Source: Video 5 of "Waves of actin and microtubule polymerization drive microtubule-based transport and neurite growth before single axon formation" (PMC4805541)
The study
The authors image cultured hippocampal neurons from embryonic day 18 rats during the multi-polar stage, when a neuron has several immature neurites and no axon has yet been specified. They ask how the actin cytoskeleton, microtubules and microtubule-based transport behave in the neurites.

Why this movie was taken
It is part of the description of untreated live neurons expressing two markers. The same field is shown twice, in greyscale. Left panel, labelled Ftractin: F-tractin-mCherry, which marks F-actin. Right panel, labelled KIF: CA-KIF5C-Venus, the Kinesin-1 motor domain (amino acids 1–560), a constitutively active motor that moves along microtubules; brightness shows where it is located. A yellow-orange arrowhead is drawn beside each panel in at least some frames; the caption does not explain it. Images were collected every 5 min, 36 frames, with a printed clock running from 0 to 175 min. Scale bar 30 µm.

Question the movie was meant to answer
How are F-actin and the kinesin motor domain distributed in the neurites over time, and is there any relation between the two?

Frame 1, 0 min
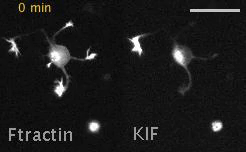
This hippocampal neuron is at the multipolar stage, with several immature neurites still competing to become the axon. Each neurite has a microtubule shaft, which serves as the track for kinesin-1, and ends in an actin-rich growth cone whose filopodia and lamellipodia probe the substrate. The KIF motor domain lacks the tail that autoinhibits and binds cargo, so it walks constitutively toward microtubule plus ends. Its accumulation at a tip therefore reports where motor delivery outpaces loss by diffusion or degradation, not cargo delivery itself. In other work, constitutively active kinesin-1 enriched in a small, alternating subset of neurites before polarization (PMC9635826). The movie asks whether actin at the tips changes along with that choice.

At the start, the neuron has polarized its motor distribution far more than its actin. F-tractin marks F-actin-rich growth cones on all four main neurites, plus a short protrusion from the soma. KIF is concentrated in the spiky growth cone of the longest, thinnest neurite, roughly 30 µm from the soma, while it is faint in the lower and right-hand tips and barely detectable in the upper one. Both markers also share a bright pool on one side of the soma, probably partly thicker cytoplasm. Actin enrichment alone thus does not predict motor accumulation here, and one frame cannot show whether this neurite will keep its lead.

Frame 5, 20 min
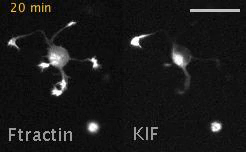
The neuron appears to be sending a growth-cone-like actin wave into its lower neurite. The short protrusion seen at the start enlarges beside the soma over 10 minutes; its F-actin patch then shifts to the neurite and travels outward at roughly 1 µm/min, reaching the distal shaft and nearly joining the tip by 20 min. That speed fits actin waves described in other neurons, probably driven by directional actin turnover, though a short side process swinging onto the neurite could look similar at 5-min sampling.

KIF enters the patch weakly at 10–15 min, and by 20 min the lower shaft looks wider in the motor channel. The wave may make room for more microtubule tracks, but KIF has not built up at that tip and the tip has not extended. The long neurite keeps its strong KIF lead although its actin cone has become more compact. A second actin-rich protrusion with faint KIF has emerged from the soma.

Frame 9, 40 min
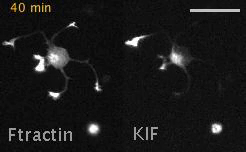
The lower neurite absorbs its actin wave: by 25 min the patch has merged with the growth cone into one broad F-actin mass, which then becomes smaller. The shaft, wider in the KIF channel at 20 min, narrows and dims again. This supports a travelling wave that widens the neurite only locally and briefly. The motor shows only a weak signal at that tip, which advances little.

The right-hand neurite instead lengthens by roughly 12 µm, turning as it grows, although KIF remains barely detectable there. Motor accumulation is therefore not needed for this growth; microtubule assembly and actin-based traction could drive it.

Beside the soma, the second protrusion expands into two actin-rich lobes. KIF follows more gradually and is clearest in the lower lobe at 40 min, perhaps as microtubules or cytoplasm enter. The long neurite still holds most of the tip-localized motor despite its modest actin cone, which advances a few micrometres only at the end.

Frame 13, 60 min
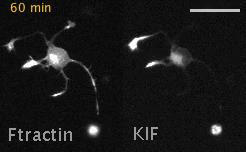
The neuron converts the protrusion beside its soma into a new neurite that steadily accumulates motor. Its actin-rich lobes merge, separate and merge again before forming one tapered growth cone on a short shaft by 60 min. F-actin was bright there from the start, but KIF builds up gradually and roughly doubles between 40 and 60 min, while the somatic pool dims. Microtubules have probably entered and been stabilized, giving kinesin a track to the tip. The long neurite keeps its KIF, so the motor now occupies two tips rather than switching outright; the new share more likely comes from the soma.

The right-hand neurite's tip advances about 10 µm by 45 min and a few more by 55 min, then stalls as its growth cone thins, with KIF still barely detectable. From 50 min an actin patch gathers at its bend, then moves and spreads outward, its brightest part speeding up from about 1 to nearly 2 µm/min, probably a second wave. The bend straightens, perhaps under tension.

The lower neurite swings its tip without net growth, then its cone collapses to a narrow actin streak as its faint tip KIF disappears.

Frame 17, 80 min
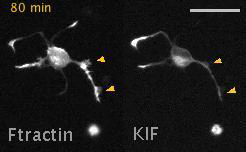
The right-hand neurite launches a new actin wave near the soma, and motor signal enters the shaft along with it. Its previous wave has cleared the mid-shaft by 65 min, leaving a small actin bulb at the tip. The new patch then travels outward at roughly 1 µm/min and reaches the tip region by 80 min, while the fan of protrusions it left at the bend becomes actin-rich again, possibly starting another wave.

In the shaft, KIF extends faintly only about as far as the advancing patch until 75 min, then continuously to the tip at 80 min. This coupling fits local widening that admits microtubules and motor, although extra cytoplasmic volume could contribute and other shafts also brighten at 80 min. A separate KIF patch, however, strengthens at the tip from 65 min, before the wave arrives and beyond an almost motor-free stretch, so some motor gets there without it. The tip retracts about 7 µm meanwhile; in other hippocampal cultures, growth cones retract toward an incoming wave and then merge with it (PMC5741660). No net growth has followed yet.

The new neurite lengthens by about 4 µm as its cone thins and its tip KIF declines. The long neurite keeps the strongest KIF despite slight retraction, whereas the lower neurite loses its tip actin.

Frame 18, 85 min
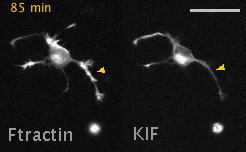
The neuron's long neurite loses much of its motor lead as its growth cone shrinks. Tip KIF falls sharply within 5 minutes and tip F-actin fades, while the neurite retracts only slightly. KIF now brightens along the shaft, so some motor has probably moved back with cytoplasm from the collapsing cone, although a focus change could contribute. The new neurite's KIF-filled tip also dims and withdraws a few micrometres as its actin gathers into a compact swelling, so no clear new winner emerges.

In the right-hand neurite, the first wave merges with the tip, forming a fan-shaped growth cone that KIF enters faintly, still without clear net growth. The actin-rich region at the bend has sent another wave a few micrometres down the shaft, supporting the earlier suspicion.

Meanwhile, F-actin rises along the upper soma edge and forms spiky ruffles at the base of the long and upper neurites. KIF there is wider but only modestly brighter, possibly an early wave.

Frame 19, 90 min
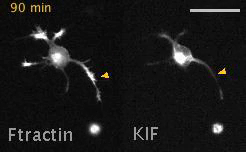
The neuron retracts several neurites together just after actin ruffled on its soma. The long neurite, once the motor leader, collapses within 5 minutes: about 15 µm of its distal shaft loses KIF, leaving only a faint F-tractin thread, probably a retraction fibre. Its remaining KIF ends near the former bend. The new neurite shortens a few micrometres and its tip loses its KIF but keeps a compact actin cone; the upper tip withdraws roughly 7 µm. In cortical neurons, somatic actin waves trigger myosin-II-dependent retraction of all neurites (PMC13538037), so a cell-wide contraction is a plausible cause here.

The somatic KIF pool brightens since 80 min by nearly as much as the two motor-rich neurites lose, so motor has probably returned with retracting cytoplasm, possibly after microtubules were lost or withdrew. No tip now dominates.

The ruffles on the upper soma edge disappear as bright, spiky actin masses appear on both the long and upper neurites. This supports an early wave that split and moved outward, about 1.3 µm/min on the long neurite. The upper neurite's actin may combine wave and retracting cone; KIF now weakly enters its shaft.

In the right-hand neurite, the second wave's brightest region moves down the shaft, followed by the arrowhead. The fan at the bend shrinks to a thin process and the tip cone narrows, while KIF stays faint distally.

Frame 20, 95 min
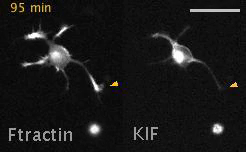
The neuron's long neurite begins to regrow behind its actin wave and recovers motor. The spiky F-actin mass moves outward by about 3 µm, and KIF advances roughly 4 µm with it, brightening at the new end. This supports the wave reading over a purely collapsing cone; wave-driven widening probably lets microtubules and kinesin re-enter. The upper neurite also re-extends a few micrometres behind its actin, but its KIF stays faint.

The right-hand neurite does the opposite. Its second wave runs outward at about 1.6 µm/min, while the tip retracts roughly 6–7 µm to meet it, leaving a thin actin thread, probably a retraction fibre. This again fits the retraction of growth cones toward incoming waves described in other cultures, which is transient and needs myosin II (PMC5741660). Actin now forms a wedge with a small fan at the new end, yet KIF thins along the shaft and does not accumulate. So far this wave has brought neither growth nor motor, but it has only just met the tip.

The new neurite's tip cone thins as F-actin brightens at its base, perhaps another wave starting, without KIF enrichment. Small actin accumulations also appear on the soma edge and beside the lower neurite's base.

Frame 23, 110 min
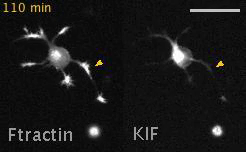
The neuron launches two new actin waves from its soma, and motor follows both at least weakly. F-actin along the soma edge gathers at the base of the right-hand neurite by 100 min, then moves out as a growth-cone-like fan at roughly 1–1.5 µm/min, the wave the arrowhead now follows. KIF thickens in the proximal shaft and ends close to the wave, again consistent with widening that admits microtubules, or simply more cytoplasm.

That neurite's previous wave merged with the tip, which regrew about 9 µm by 105 min and then paused, completing a cycle of retraction and re-extension. A small KIF patch becomes distinct there at 105 min and strengthens by 110 min, although the shaft between becomes almost KIF-free, probably because it is so thin. Growth and some motor accumulation can therefore follow a wave's arrival with a delay.

The actin beside the lower neurite's base enters the shaft, rebuilding a spiky growth cone with faint KIF. Its former thin end disappears, so this is not net lengthening.

The long neurite's motor recovery proves brief: tip KIF peaks at 100 min, then fades as its actin breaks into a streak and side protrusions. No tip dominates.

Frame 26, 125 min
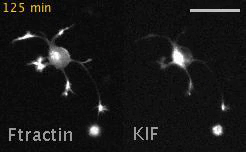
The neuron completes another wave cycle in its right-hand neurite, whose tip starts gaining motor before the wave gets there. Tip KIF strengthens clearly by 115 min while the distal shaft is still nearly motor-free. The arrowhead-marked actin wave, which had moved at about 1.3 µm/min, then covers roughly 16 µm in the next 5 minutes (about 3 µm/min) and reaches the tip region by 120 min, leaving a thin side process at the bend. KIF becomes continuous along the shaft to the tip at 120 min, then nearly vanishes from the shaft as it brightens further at the tip, which grows about 6 µm after being almost stationary. This fits waves opening a transient path for motor on top of slower delivery or retention at the tip, although compacted cytoplasm could add to the tip signal.

The new neurite receives actin from a patch that appears beside its base at 115 min, enlarges and merges into a lobed cone. KIF enters one step later while the old distal end shortens. The lower neurite lengthens by about 5–6 µm and its KIF strengthens. The long neurite gathers its side protrusions into one mass, regains tip KIF at 120 min, then re-extends roughly 8 µm as that KIF dims. The once motor-poor right-hand tip is now the brightest.

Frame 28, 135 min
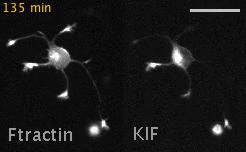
The neuron delivers actin to nearly every tip, but KIF builds up strongly in only one. In the new neurite, the lobed actin cone moves about 6 µm away from the soma, drawing out a slender shaft behind it. KIF fills that shaft continuously and strengthens at both steps, making this the most motor-rich tip. Microtubules have probably advanced into the cone, opening a track, while the smaller, dimmer somatic KIF pool suggests some motor came from there.

The right-hand neurite surges 8–9 µm by 130 min, then nearly pauses. This growth follows wave and motor arrival; its tip keeps KIF although the shaft is almost motor-free.

The long neurite's actin mass reaches its tip at roughly 1 µm/min, with 3–4 µm of growth but little KIF. The lower neurite's actin merges into a triangular cone as shaft KIF fades, and the upper neurite's actin moves outward with barely any motor. Wave arrival thus does not set how much motor accumulates. F-actin also brightens along the upper soma edge at 135 min, possibly preparing another wave.

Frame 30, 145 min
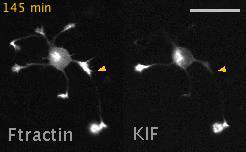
The neuron turns the actin gathered on its soma edge into another wave along the right-hand neurite, confirming the earlier suspicion. By 140 min a spiky F-actin mass spans the soma edge and neurite base; by 145 min it has left the soma, its front advancing at about 1.3 µm/min (arrowhead). KIF extends into the widening shaft, strengthens by 145 min and ends near the wave front, again fitting local widening that admits microtubules and motor. Beyond it the shaft becomes extremely thin; the distal tip keeps its motor but does not lengthen, so this wave has not yet affected the tip.

The new neurite grows steadily by about 6–7 µm while its KIF gathers into an intense terminal pool. Its F-actin cone shrinks and dims, so a large actin mass is not needed to retain motor, probably because microtubules keep delivering it. KIF fades in the long and lower neurites despite their actin-rich, reshaping tips. A small actin fan also forms near the long neurite's bend, without clear KIF enrichment.

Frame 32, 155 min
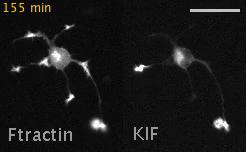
The neuron carries its latest right-hand wave outward while motor fills the entire shaft. By 150 min the F-actin front has moved about 6 µm, and it then disperses as actin brightens again at the bend. KIF runs faintly to the tip at 150 min and more strongly at 155 min, ahead of the main actin mass. Opening of the very thin shaft could admit microtubules or simply more cytoplasm. The tip advances only slightly. It lies against a round body, bright in both markers, that has been on the substrate since the start and is not part of this neurite, probably a rounded cell or debris; where they overlap, tip motor cannot be compared reliably in size.

The actin fan on the long neurite proves to be a wave, moving outward about 7 µm after 150 min. KIF extends faintly to near its front, while the tip beyond thins to a thread.

The new neurite stops growing but retains its intense terminal KIF as the motor behind it fades. A new actin wedge appears at its base without KIF enrichment, possibly a nascent wave.

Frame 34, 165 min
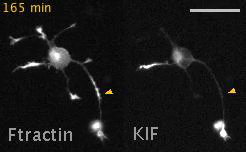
The neuron sends actin outward along three neurites, but motor responds differently in each. In the right-hand neurite the bend's F-actin forms a compact wave at 160 min, then races outward at about 2.5 µm/min while thinning into a streak. KIF brightens around the wave at 160 min and weakens again as it thins, while the tip grows roughly 5–6 µm before the wave arrives. Motor delivered earlier or microtubule growth could support this advance. The tip now separates visibly from the round body and is itself KIF-rich, so tip motor there is real.

The base wedge on the new neurite proves to be a wave, travelling about 1 µm/min. KIF enters weakly at 160 min; by 165 min its terminal pool stretches back into a bright strip overlapping the wave, without tip growth. Widening probably admits motor from both directions.

The long neurite's wave reaches its tip with slight extension but almost no KIF. Instead, motor extends faintly into an actin-tipped side process sprouting near its bend. The fan that formed at the same place at 145–150 min turned into a wave, so this is more likely the next wave starting than a new branch.

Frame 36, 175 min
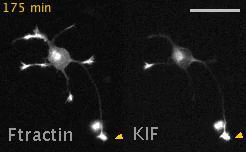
The neuron brings a fast actin wave into the right-hand tip, which already holds much of the motor. The wave travels at 2–3 µm/min, then merges with the tip by 175 min. KIF brightens locally with the wave and in the distal shaft, fitting transient widening, but the tip becomes compact without growing. At the bend, the actin-rich process lengthens 2–3 µm and spreads into a fan, and KIF faintly enters it, perhaps as microtubules invade a branch.

The long neurite's side process folds into the main shaft, as expected of a wave. Its actin spreads outward as a spiky mass, and KIF follows faintly while the old tip thins to a thread.

The new neurite loses about half of its KIF by 170 min as the wave joins its tip, which retracts about 4 µm; the somatic pool brightens at the same step, so motor has probably drained back, as it did when the long neurite collapsed. What remains is a compact terminal pool, with fresh actin near the base. The movie ends with motor shared mainly between two tips. Waves often precede motor entry, but neither lasting accumulation nor growth reliably follows.

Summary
This multipolar neuron repeatedly sends growth-cone-like actin waves from its soma or proximal shafts to its neurite tips, usually at 1–2.5 µm/min and briefly about 3. Such waves probably move by directional actin turnover. Shafts often widen as a wave passes, and KIF enters, perhaps because microtubules gain room. A tip may retract to meet a wave and then re-extend (right-hand neurite, 90–105 min), as described in other cultures (PMC5741660).

At 0 min, every main neurite has tip actin, but KIF is concentrated in the long neurite. Between 20 and 60 min, a protrusion from the soma becomes a new neurite that gains motor steadily. At 85–90 min, just after actin ruffles on the soma, several neurites retract together and the long neurite loses its lead; its motor recovery, peaking at 100 min, is brief. The right-hand neurite receives repeated waves. Its tip KIF starts rising by 110–115 min, one wave arrives near 120 min, and the tip then surges by 130 min. Overall this neurite grows from about 15 to over 50 µm. The new neurite builds a strong terminal pool from 130 to 145 min and loses about half its KIF near 170 min. At 175 min these two tips share most of the tip motor, so the movie shows no single lasting winner.

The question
The movie answers this partly. F-actin is enriched at most tips and in travelling waves, whereas KIF concentrates in one or a few tips and changes over time (0, 95, 145 and 175 min). The two are related locally: KIF extends along the shaft with or close behind several right-hand waves (65–80, 105–120 and 140–145 min). However, actin-rich tips can lack KIF (the upper neurite at 0 min, the long neurite at 145 min). Right-hand tip KIF also rises at 65–75 and 105–115 min beyond a nearly motor-free shaft, before the next wave arrives; the second rise may be a delayed effect of the wave that met the tip at 95 min. Waves thus seem to favour motor entry without being strictly required or determining retention. In another neuron of this study, EB1 signal in the shaft rises and falls with F-tractin as waves pass, which supports microtubule entry, though soluble EB1 would also report volume. One neuron, 5-min sampling, and no microtubule or volume marker here leave causation open.

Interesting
1. The right-hand tip keeps its KIF from 125 to 145 min although its shaft is thread-thin and almost motor-free. Motor may be retained locally on stable microtubules, or trapped by slow diffusion. In other neurons, kinesin-1 left neurites with retrograde microtubule flow (PMC9635826), so a tip with little such flow could hold it. I am fairly sure of the retention. Photobleaching the tip, with a microtubule marker, would measure resupply.

2. Neurites and soma seem to share one motor pool. Between 80 and 90 min the somatic KIF gains nearly what the long and new neurites lose, while the cell's total stays about the same and somatic F-tractin does not rise with it, which argues against focus alone. The pool shrinks again as the new neurite fills (125–145 min) and rises when it empties (165–170 min). I am fairly sure of the pattern, less of the cause. In cortical neurons, somatic actin waves trigger retraction of all neurites (PMC13538037), which could return motor. Photoconverting KIF at one tip and blocking myosin II would test it.

3. Actin waves or patches re-form at the bend of the right-hand neurite (50, 80 and 155–160 min), where an actin-tipped process with faint KIF remains at 175 min. The bend could be a site for wave initiation and branching; this is tentative. Neurites grown on curved micropatterns, with faster imaging and a microtubule marker, could test whether bending matters.

